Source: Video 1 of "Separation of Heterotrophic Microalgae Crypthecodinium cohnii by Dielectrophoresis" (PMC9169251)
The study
The authors grow the lipid-producing dinoflagellate microalga Crypthecodinium cohnii, whose cells vary in size and lipid content, and pump them through a microfluidic channel (500 µm wide, 40 µm high) with thin Ti/Pt electrodes, 20 µm wide, on its top and bottom walls. An AC voltage on one electrode pair creates an uneven electric field that can exert a dielectrophoretic (DEP) force on cells.

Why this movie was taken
It is the brightfield example of cells meeting the powered electrode pair; a separate video shows fluorescence. Cells were centrifuged beforehand to make them non-motile, so they are carried by the flow (20 µL/h in the paper). The dark bars are the electrodes, with the bottom ones hidden under the top ones. Voltage 10 Vpp; the supplement says 10 MHz, the paper's text 1 MHz. Which pair is powered and the flow direction in this view are not stated. There is no stain colour in this view. The paper gives 35 frames per s for recording; the playback rate of this file is uncertain. Scale bar 20 µm.

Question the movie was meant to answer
How do the cells move as they reach the electrodes, and do all cells behave alike?

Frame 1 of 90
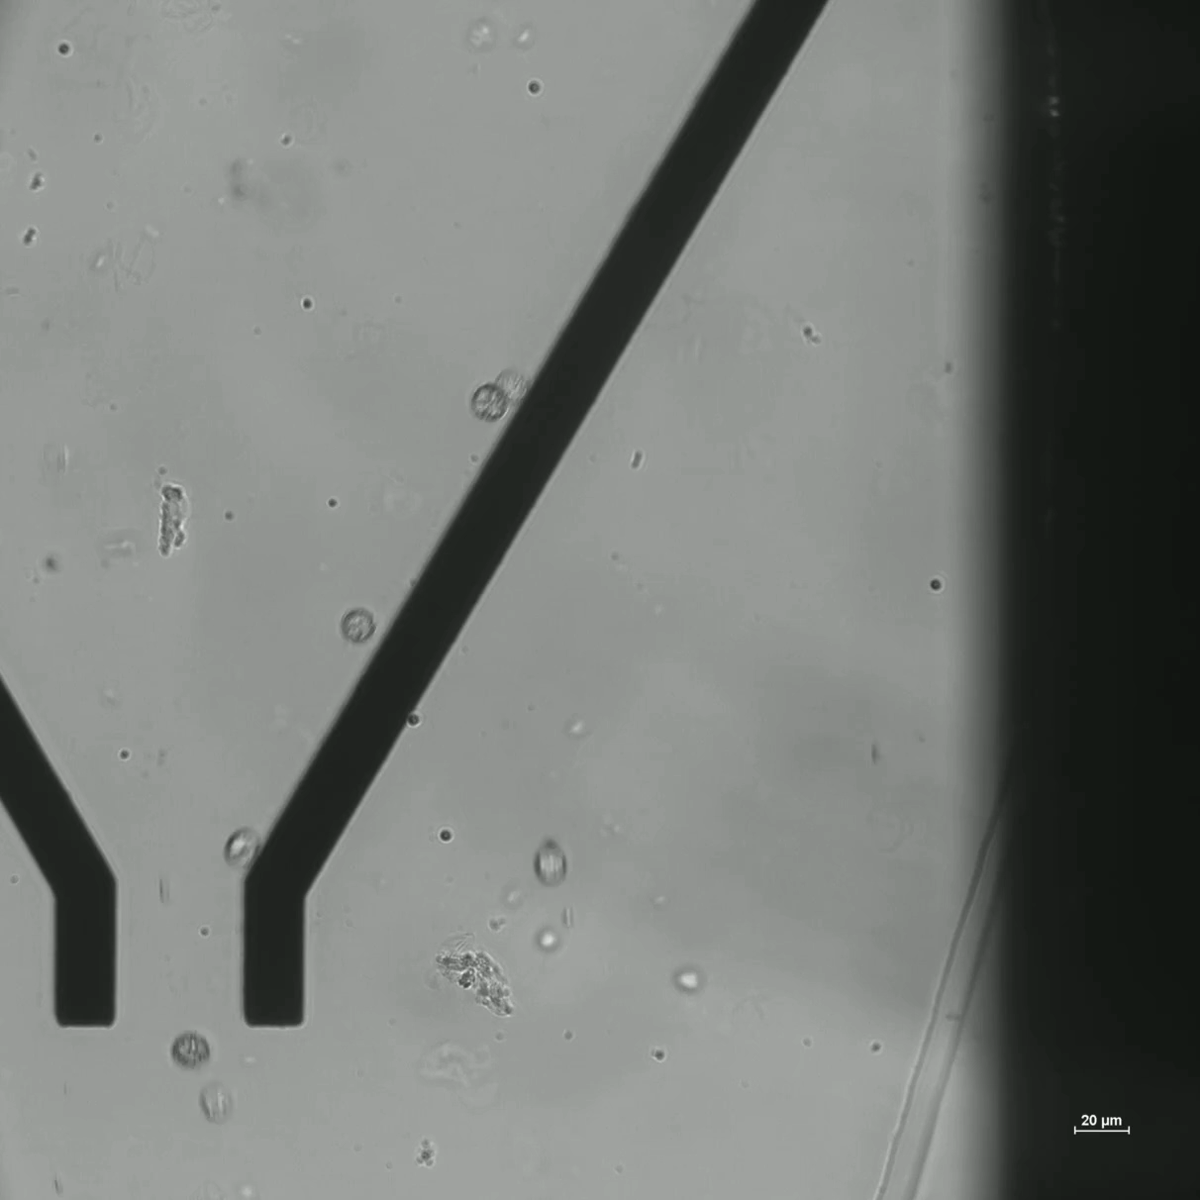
*Crypthecodinium cohnii* is a heterotrophic dinoflagellate that stores carbon as DHA-rich lipid droplets, so cells in one culture differ in size and internal composition. It normally swims with two flagella, but here centrifugation has left the cells non-motile, so flow, gravity and electrical force should dominate their movement. In an uneven AC field, each cell polarizes. A cell less polarizable than the medium is pushed from the strong field near the electrodes (negative DEP), while a more polarizable one is pulled in. At megahertz frequencies the field largely bypasses the membrane's insulation, so the cell interior, including poorly conducting lipid, can influence the response. The force also grows with cell volume, so larger cells should generally be deflected more strongly against drag.

Several rounded cells, about 12–15 µm across with granular interiors, lie along the inner edge of the slanted electrode: a touching or overlapping pair, a single cell, and another at the bend. Two more lie just beyond the funnel's opening, and others lie outside it. This arrangement fits cells held back by negative DEP and guided toward the gap, but one still frame cannot show motion or exclude adhesion. The granules could be lipid, starch or other organelles; without a stain, lipid content cannot be read here.

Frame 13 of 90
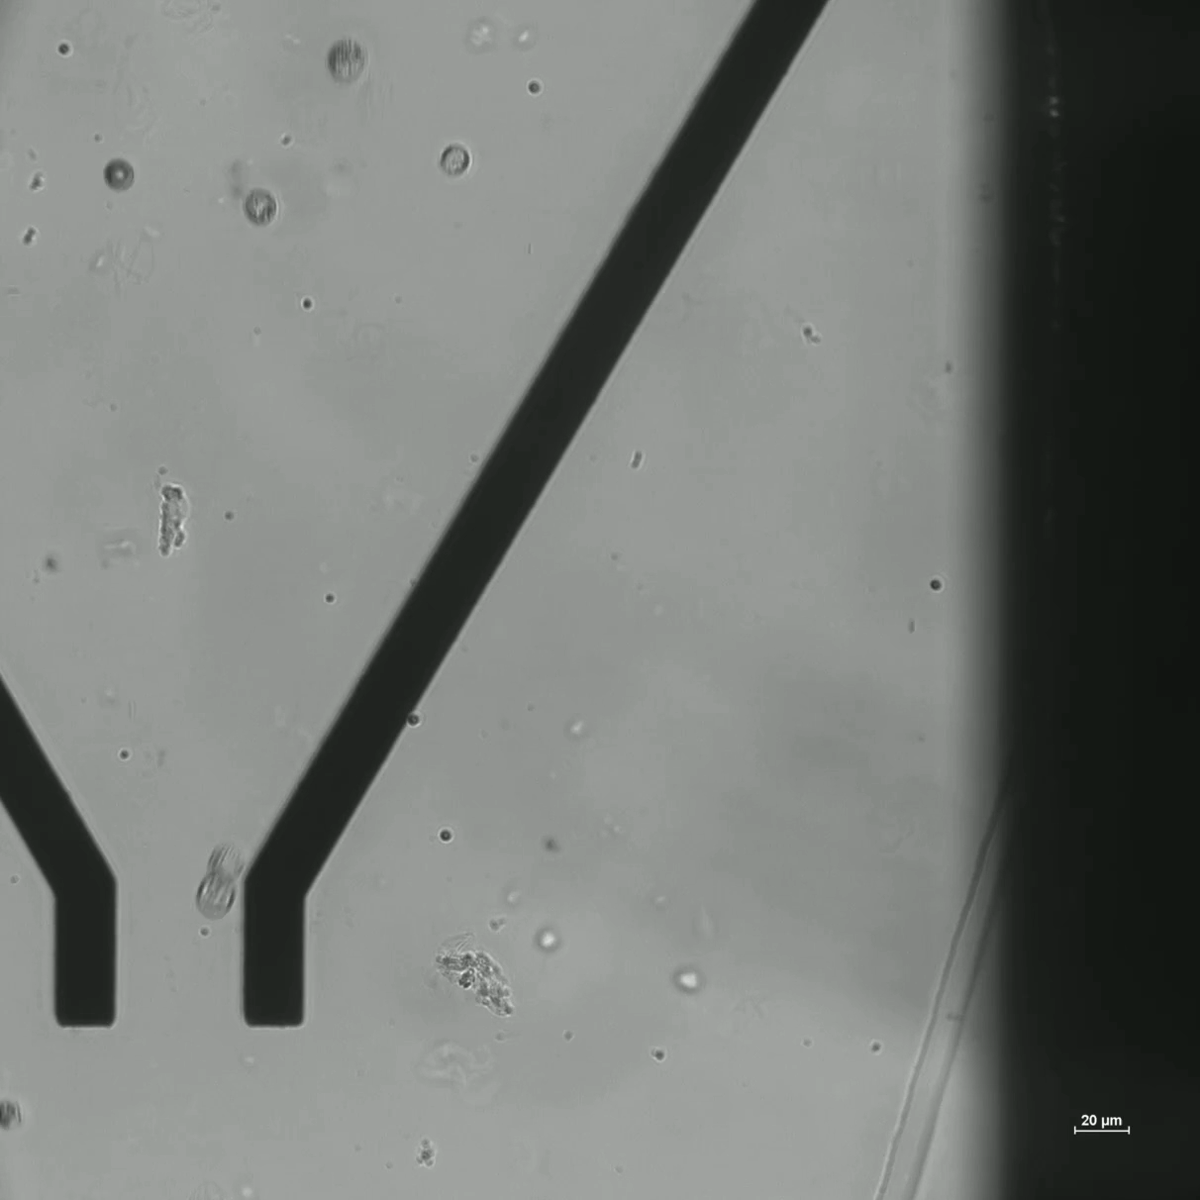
The flow carries these non-motile cells toward the narrow gap, while a repulsive force keeps those at the slanted electrode from crossing it. The single cell slid along the electrode's inner edge, passed through the gap and left downstream; the pair followed and is now at the gap's entrance. This sliding argues against adhesion and supports negative DEP.

A cell outside the funnel ran straight downstream at roughly twice the downstream speed of the guided cells. Its path traces back beneath the slanted arm, so it had probably crossed before the movie began. The guided cells accelerated on leaving the slanted edge, as expected when DEP stops opposing drag, although height in the channel also affects speed.

The pair stayed together but turned over as it travelled, probably rolled by shear near the electrode. Attraction between polarized cells or physical attachment could hold it together.

Four new cells have entered upstream, still well away from the electrode, on nearly straight paths. No cell crossed the guiding arm in this interval. At the opposite arm, though, a rounded cell at the edge of the view slipped under the metal and came out still running straight at about 20 µm per frame, so the two arms may not push equally.

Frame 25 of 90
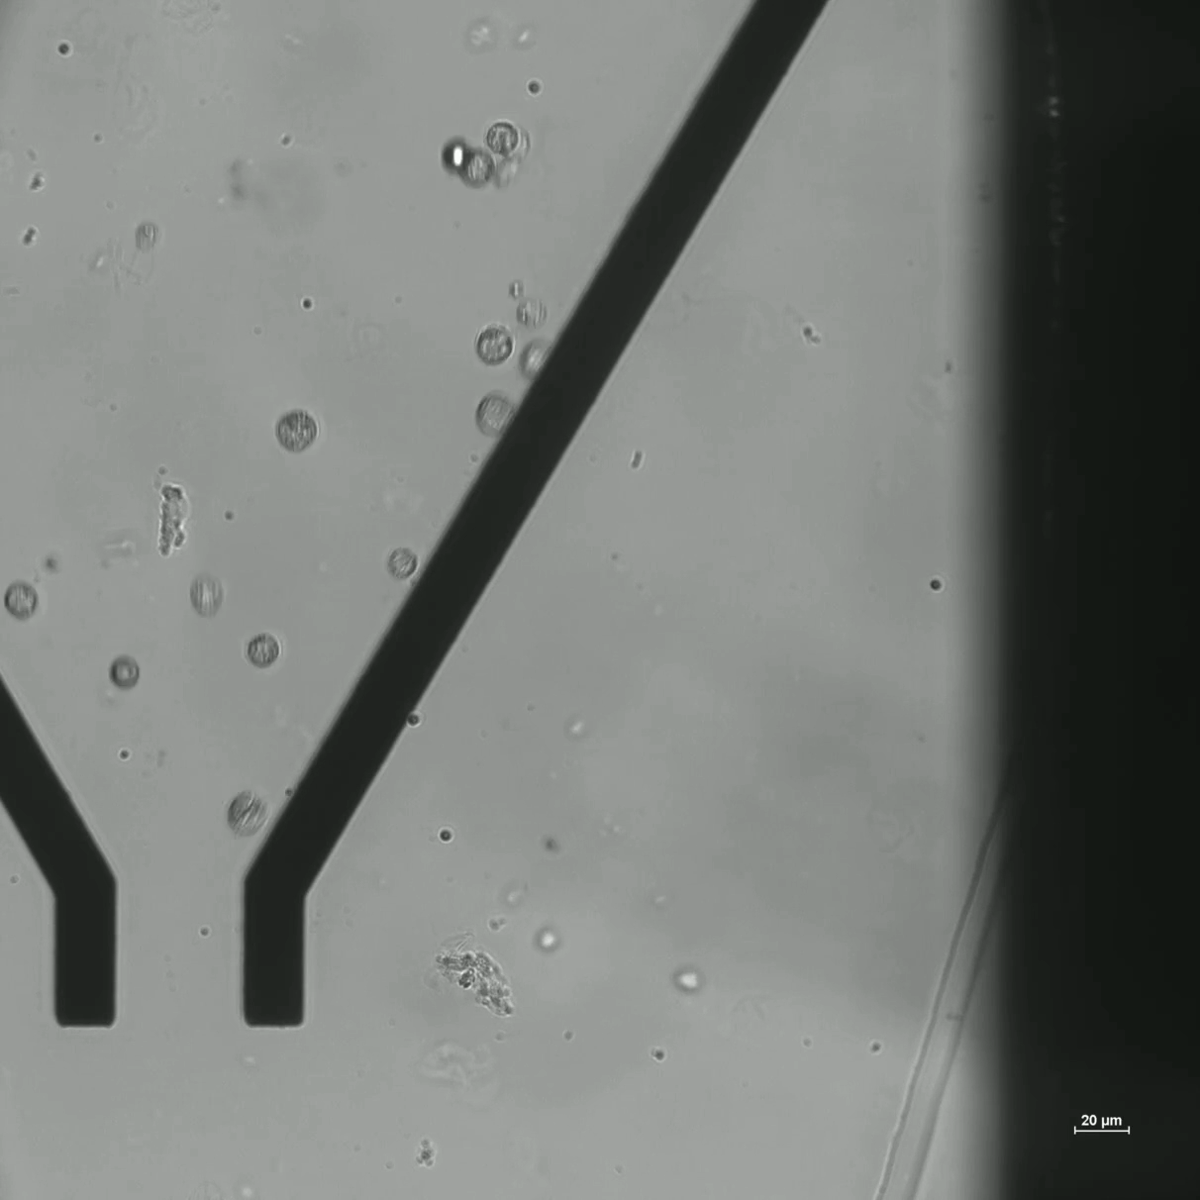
The electrode is now turning cells of clearly different size toward the gap. One of the four cells that had just entered is a fast, larger cell (about 13 µm) that overtook its neighbours on a nearly straight path. Close to the slanted edge it slowed and veered along it toward the gap. The smallest of the four (about 11 µm) did the same farther upstream, losing downstream speed more gradually. The other two, away from the edge, kept nearly straight paths. Because these thin electrodes barely obstruct the channel, negative DEP explains the local turning better than mechanical blocking.

Several later arrivals also slide inside the edge, and none is seen crossing. At this voltage, the repulsion is apparently sufficient across this size range; lipid effects remain unreadable.

The pair left through the gap still joined. A cluster has entered upstream, including one strongly refractive body, possibly a lipid-rich cell or droplet. It is already grouped away from the visible electrode, so its members may be sticking together.

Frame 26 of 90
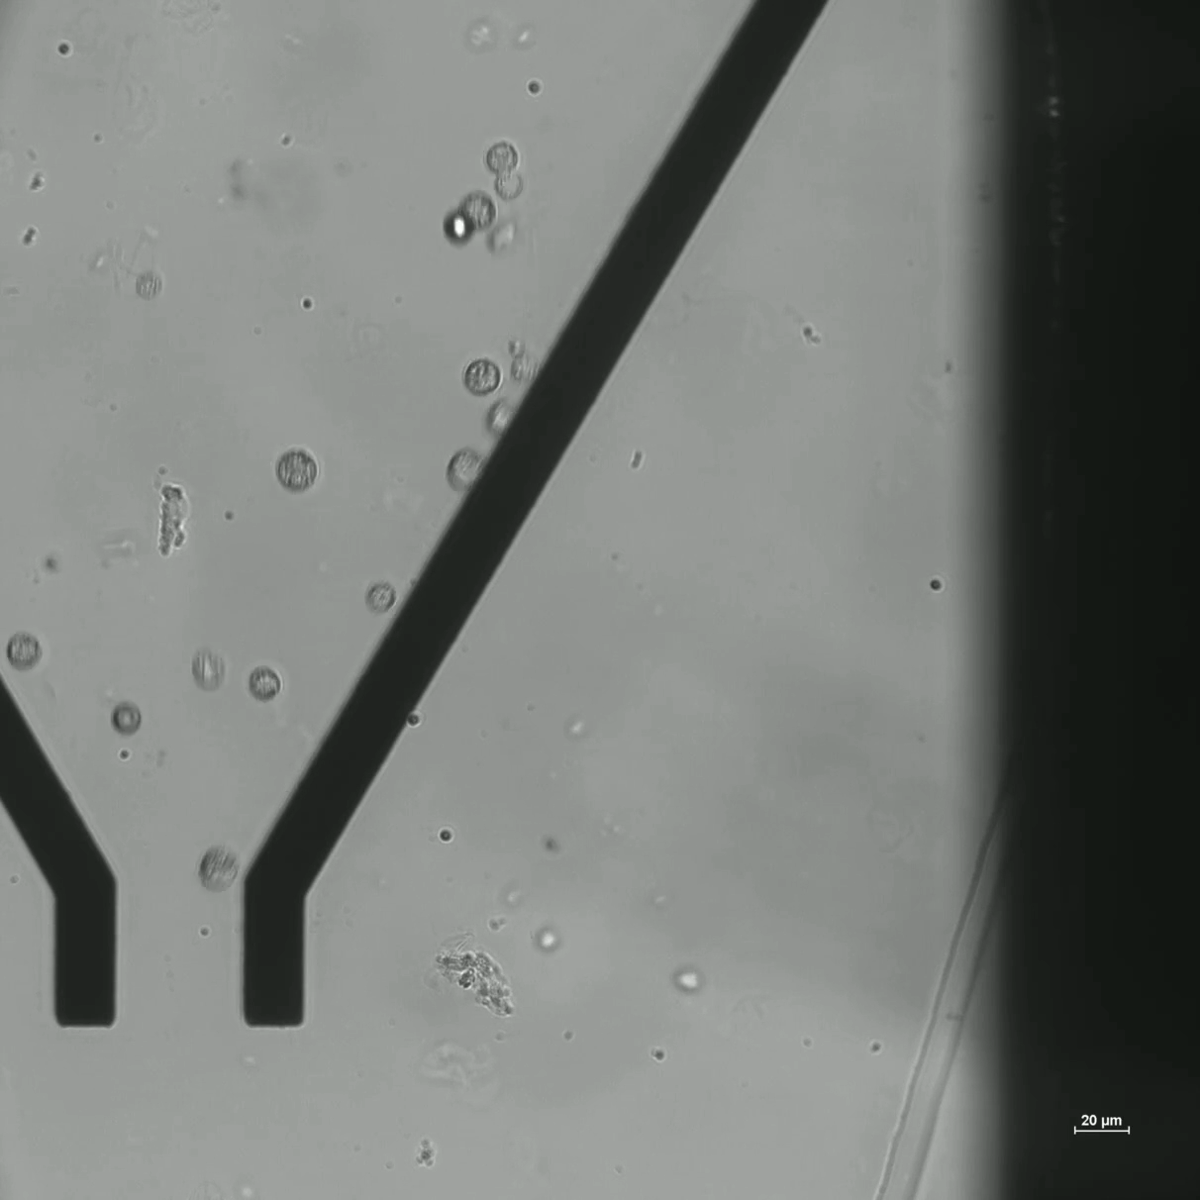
The repulsion is holding each cell where it balances drag, so slower cells turn farther from the electrode. Two fast cells slide parallel to the slanted edge at about 22 µm per frame with their margins against or slightly beneath it. A slower cell upstream is already veering while still well inside the edge, and the smallest one follows a parallel track at about 14 µm per frame, just clear of the metal. Another large cell has rounded the bend into the gap.

Away from the edge, cells keep straight paths at about 12–27 µm per frame. The largest, about 15 µm, is not the fastest, so differing heights in the channel's flow profile probably set speed more than size does.

The upstream cluster is loosening as its members advance at different rates, and the refractive body has moved ahead of the cell beside it. This weakens my suggestion that they stick together; they were probably mostly overlapping at different heights.

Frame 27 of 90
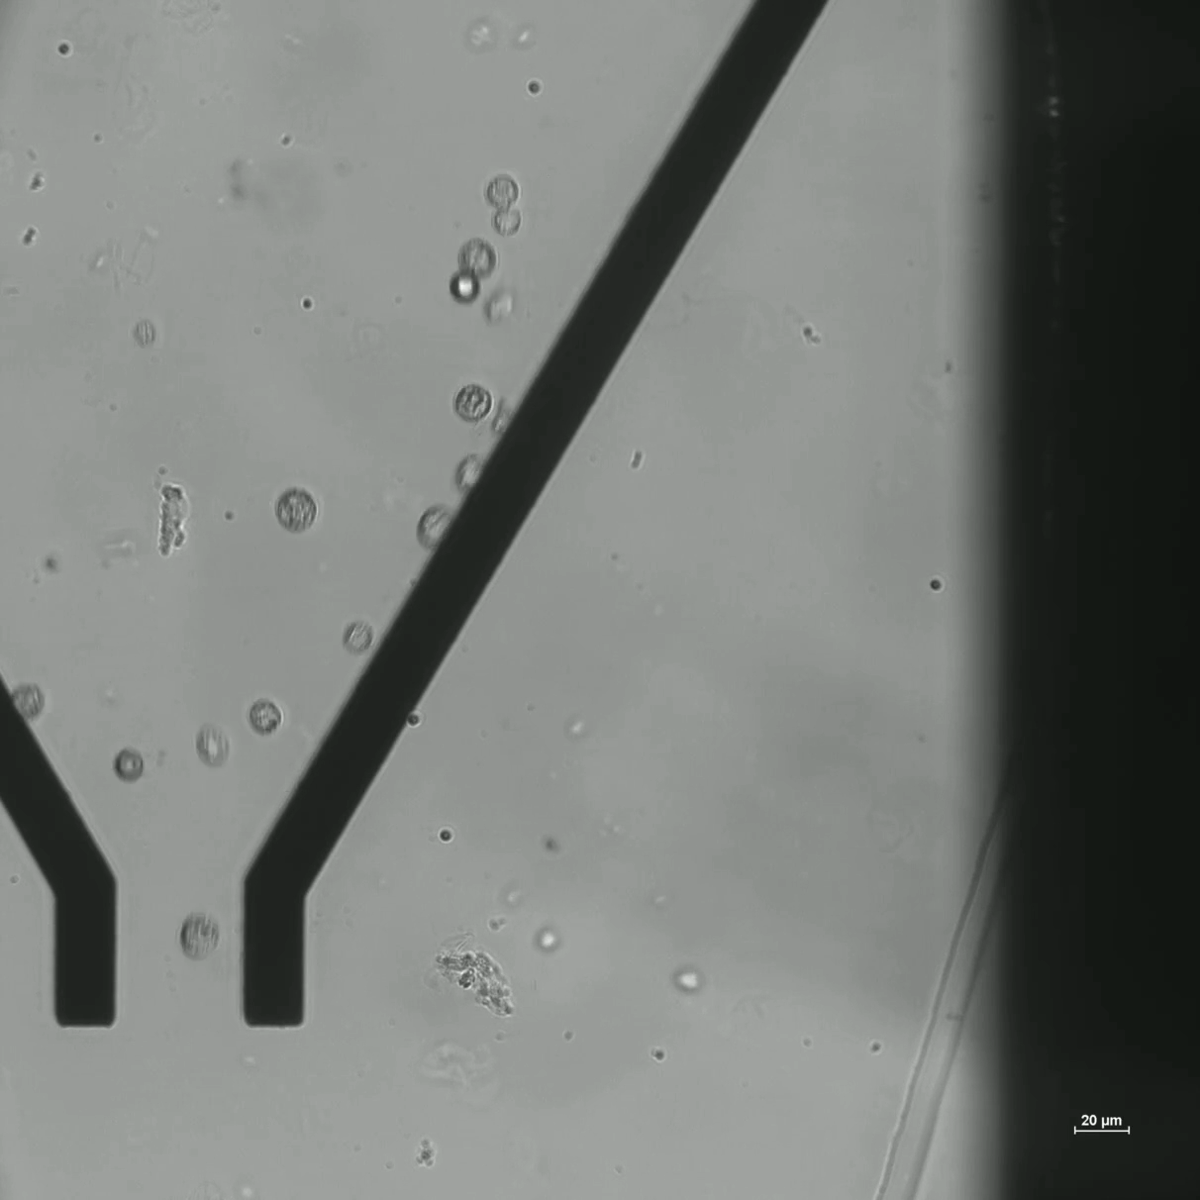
The repulsion acts sideways as well as upstream, and it sorts cells by how close they come to the electrode. Two large cells keep sliding parallel to the slanted edge at about 24 µm per frame, partly hidden under the metal. A third has overtaken a slower neighbour and reached the edge while still converging on it. That neighbour, with clear fluid beside it, is already veering and advances only about 10 µm. The cell leaving the bend shifts toward the middle of the gap; inertia is negligible at this scale, so this fits a continuing push from the electrode.

Another cell has just met the opposite electrode, with almost no turn yet.

Away from the edges, a blurred cell passes a sharply focused one at over twice its speed, supporting height-dependent flow. Upstream, two cells advance together, so some may be joined; the refractive body's lead could also be a pair rolling, making my overlap explanation less certain.

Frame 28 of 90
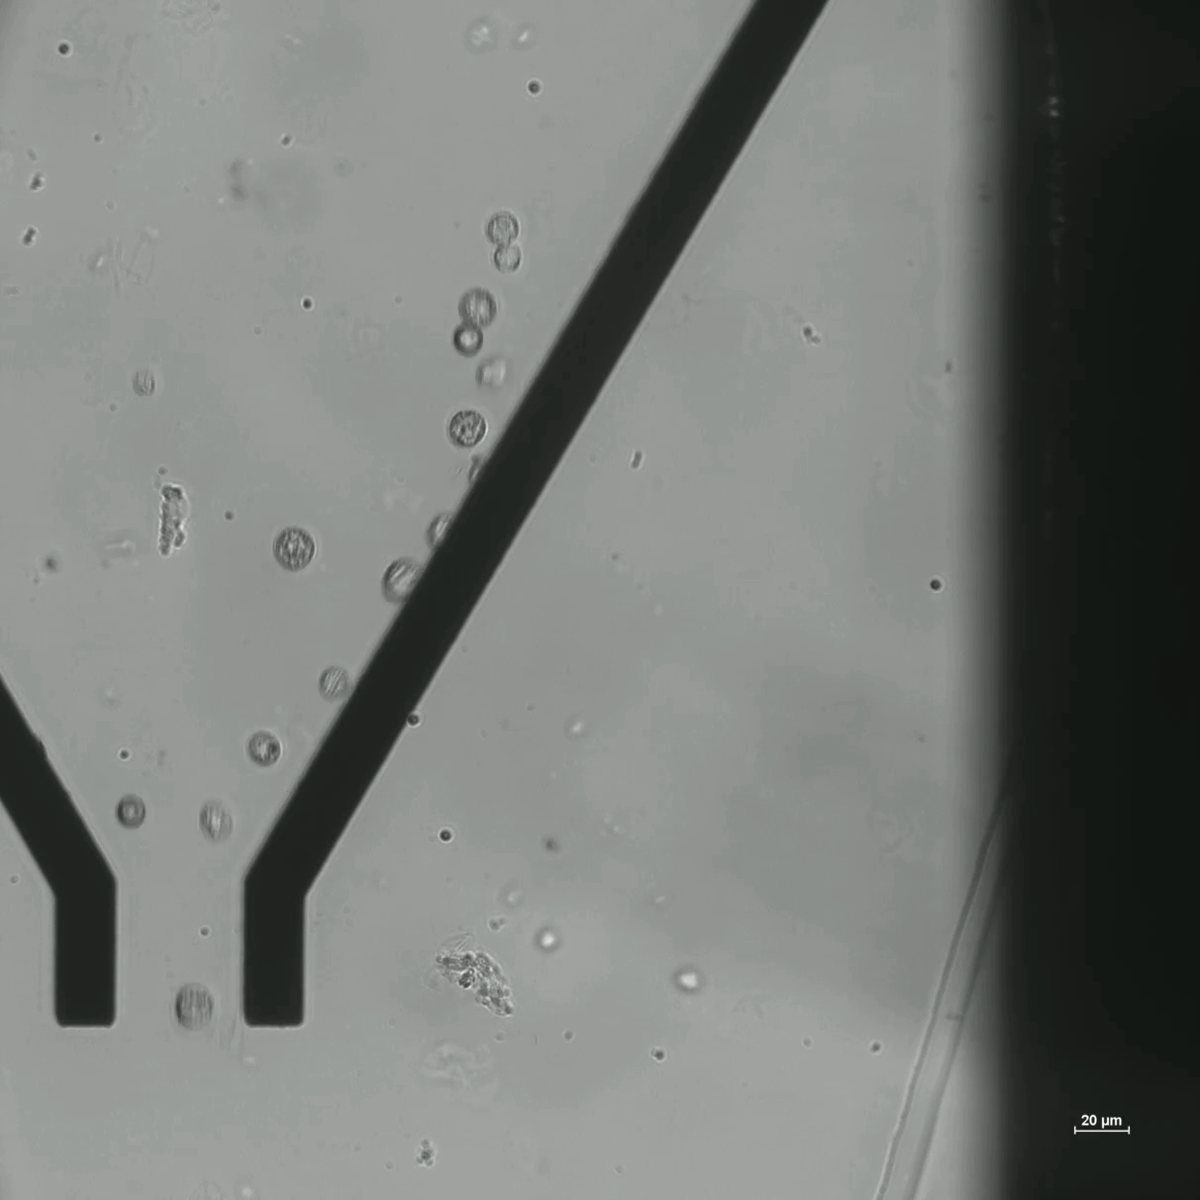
The opposite arm of the funnel again shows little sign of repelling a cell. The cell that met it has gone almost completely beneath the metal, leaving only a slight bulge at the inner edge, and its roughly straight path shows little turning, like the cell that slipped under this arm early in the movie. That electrode could be weaker or unpowered, or this cell's drag could exceed its DEP barrier, for example because it is fast, small or less repelled. Whether it crosses is not yet visible.

On the other arm, the repulsion still holds: four cells slide parallel to the edge at about 19–24 µm per frame. Two are now half or more under the metal, so they lie deeper in the barrier. The slow cell beside them advances only about 10 µm, still veering with clear fluid at its margin.

The upstream pair advances about 13 µm as a unit, favouring true attachment. The refractive body and its neighbour also stay in contact, at about 18–20 µm. The body looks duller, probably from a change in height or rolling, so its brightness is poor evidence for lipid.

